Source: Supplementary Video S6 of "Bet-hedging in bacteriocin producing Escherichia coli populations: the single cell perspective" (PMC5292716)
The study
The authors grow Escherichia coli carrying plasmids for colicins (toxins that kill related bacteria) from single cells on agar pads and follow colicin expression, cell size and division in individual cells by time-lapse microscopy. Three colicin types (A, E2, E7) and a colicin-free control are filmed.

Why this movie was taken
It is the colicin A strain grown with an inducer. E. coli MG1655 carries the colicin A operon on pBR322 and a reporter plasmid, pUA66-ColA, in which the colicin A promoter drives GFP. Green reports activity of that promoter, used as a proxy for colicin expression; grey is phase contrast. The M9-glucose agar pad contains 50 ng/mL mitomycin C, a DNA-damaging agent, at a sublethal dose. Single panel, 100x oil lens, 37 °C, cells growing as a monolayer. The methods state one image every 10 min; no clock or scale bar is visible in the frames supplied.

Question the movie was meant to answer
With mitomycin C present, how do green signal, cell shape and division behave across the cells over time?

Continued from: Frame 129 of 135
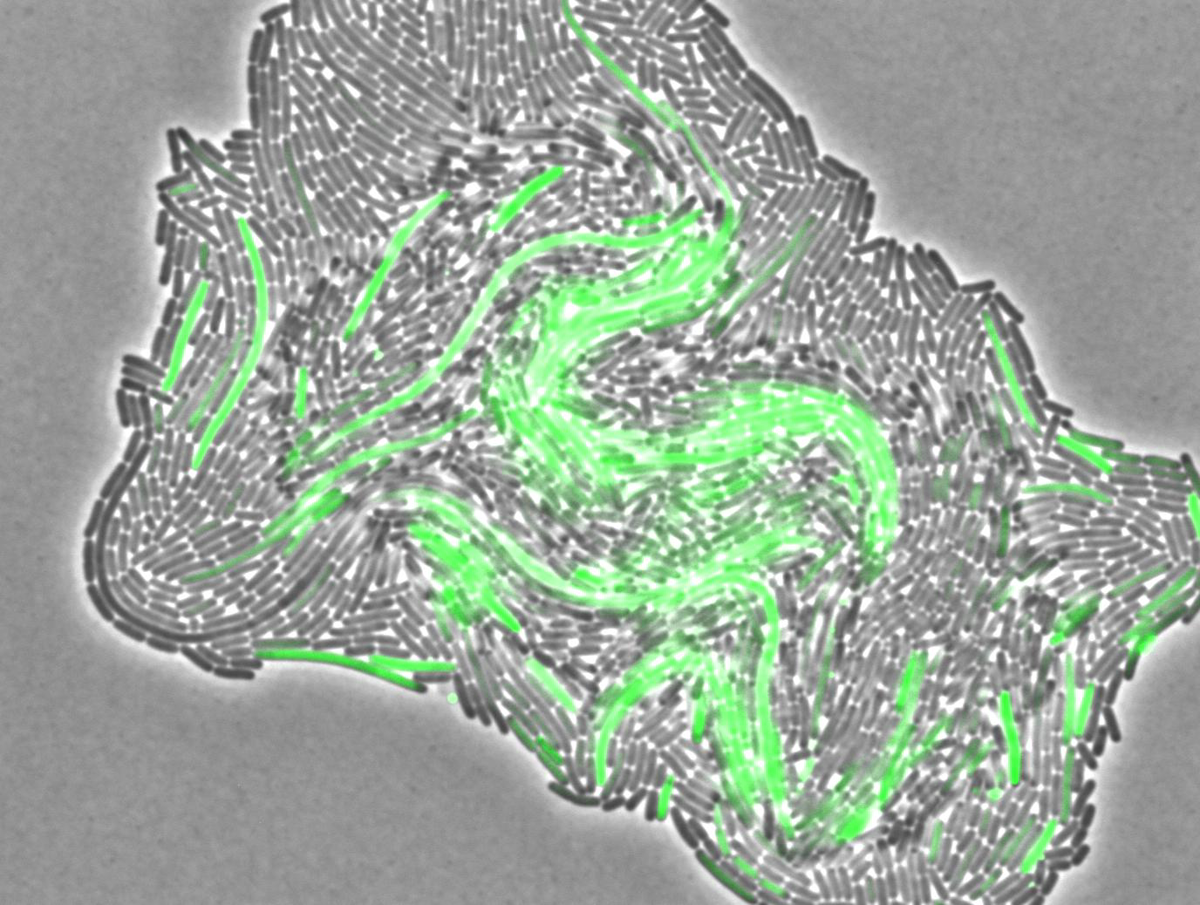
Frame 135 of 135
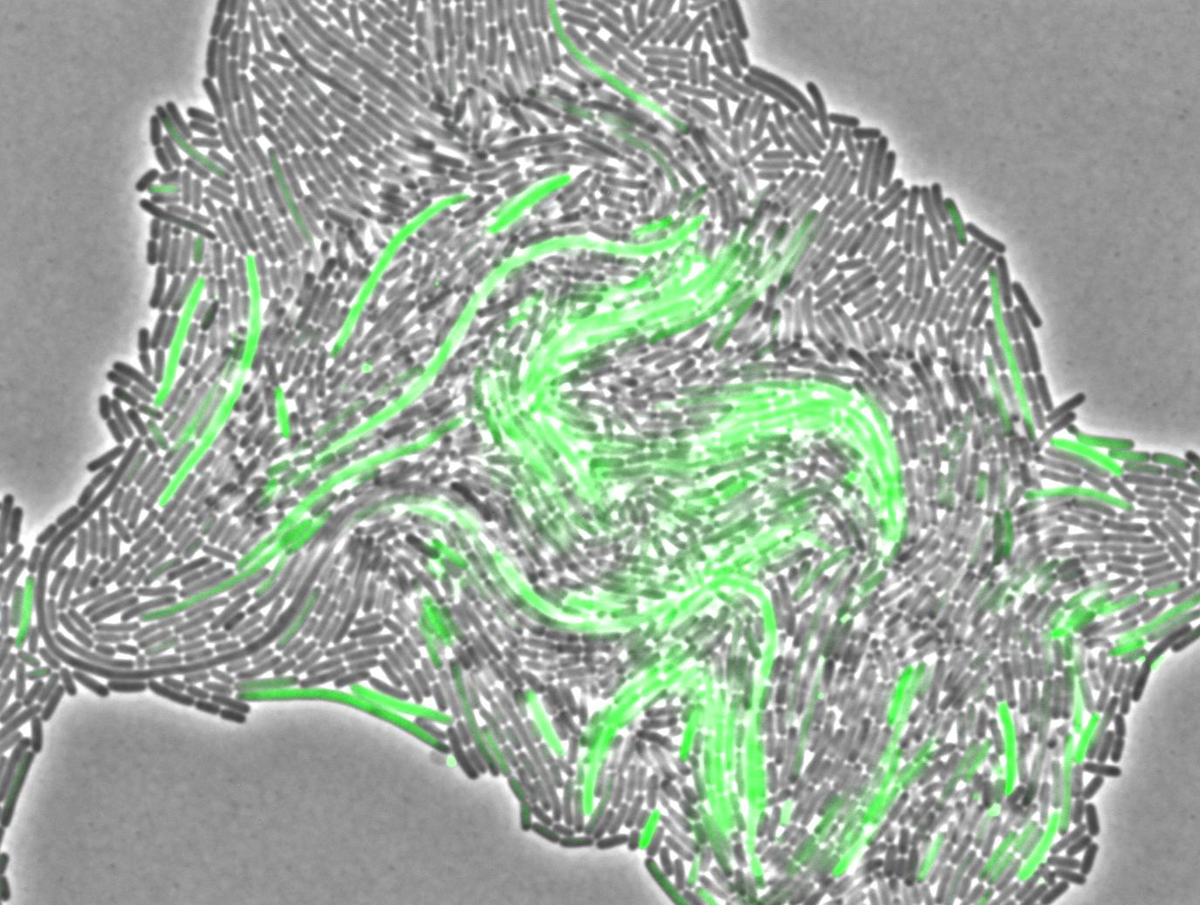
The colony ends as a mixture: mostly short, dim rods still expanding it, with a minority of colicin A producers, some filamentous and several lost. Beneath the lower arm of the tangle, a bright cluster breaks up. Its lower rod fades at frame 131 and is gone by frame 132, and by frame 135 only two small patches remain among dim rods. Lysis of some producers is plausible, but stacking and sliding here prevent a firm call. The tangle's core keeps resolving into short, weakly glowing rods.

In the neck, the inner of the two overlapping filaments has lost nearly all its GFP by frame 131, and dark rods lie along its path. The outer one dims slightly at frames 131–132 but recovers by frame 133, so the inner loss is specific to that cell. Rupture is the simplest explanation, though rods sliding over it could also hide it.

Growth brings the left lobe's tip against another group of cells, probably a second microcolony, which enters view at frame 133 and contains a glowing rod. If its founder was different, sporadic induction is not peculiar to this lineage. Left-lobe filaments stay bright and intact, so strong promoter activity still does not guarantee prompt lysis.

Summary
Mitomycin C lesions probably trigger RecA-driven LexA cleavage, which opens the colicin A promoter and induces SulA, hindering FtsZ-based division while growth continues. Times assume 10 min per image. One dim founder divides about every 70 min at first, giving four rods by frame 12 (2 h) and about twenty by frame 35 (5.7 h), when one undivided, lengthening rod clearly glows. By frame 52 (8.5 h) bright, septum-free filaments lie among short, dim, dividing cells. From frames 58–60 filaments cut off short bright cells at a free end, so arrest is incomplete. Producers then arise at scattered sites, and by frames 80–82 (13 h) growth probably buckles the monolayer. A producer segment probably ruptures at frames 84–85 (14 h), a filament clearly at frame 94 (15.5 h), and losses recur at frames 98, 108, 110–114 and 122. Some tracks fade and segment at frames 85–90 and 105–109, suggesting recovery. By frame 135 (22 h) most cells are short and dim, with a bright minority. LexA, SulA, lysis protein and colicin itself were never visualised.

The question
The movie answers it partly. With mitomycin C present, GFP is heterogeneous: most cells stay dim, short and dividing, while a growing minority brightens, often filamenting (frames 35, 52, 69, 95). The coupling is loose: one cell brightened at frames 58–63 before lengthening by frame 82, filaments can divide while bright, and short bright rods are common later. Abrupt losses suggest that some producers lyse. Very weak GFP falls below the display's lower cut-off, so "dim" need not mean silent. The movie alone cannot show that mitomycin C causes induction. The paper's uninduced colicin A movie (Video S2) also contains scattered weak cells, a bright cluster and one bright filament, and colicin A promoter activity in a small fraction of undamaged cultures is known (PMC2994835). Display scaling and apparently image interval differ between the two movies, so levels and times cannot be compared directly. No label confirms the strain, and stacking makes late single-cell GFP and septa unreliable.

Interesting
Strong producers differ greatly in survival. Compact bright rods broke into round bodies at frame 110, while left-lobe filaments stayed bright to frame 135. For colicin E2, release depends on lysis gene expression rather than on a toxin threshold (PMC4353708), so the promoter reporter may miss the control that matters. I am fairly sure of the contrast, not the cause. A lysis-protein fusion, a membrane-integrity dye and a lysis-gene deletion would test it.

The first two adjacent producers were not close relatives: they descend from different daughters of the founder. Their joint onset therefore argues against recently inherited damage, although later bundles may still be related cells, since filaments shed bright daughters. At low mitomycin C doses, colicin E2 cells also switch on over a broad time window (PMC4353708). Lineage tracking in microfluidic channels, with RecA and FtsZ reporters and a destabilised GFP, would separate inheritance, position and recovery.

Producers may push the colony into layers early. Disorder starts between the long bundles at frames 80–82, whereas the uninduced colony, mostly short dim rods, also stacks but only at roughly five times the area. Crowding alone is thus enough eventually; filaments probably hasten it, with moderate confidence from one colony each. Confocal stacks comparing a *sulA* deletion with the parent at equal colony size would test this.

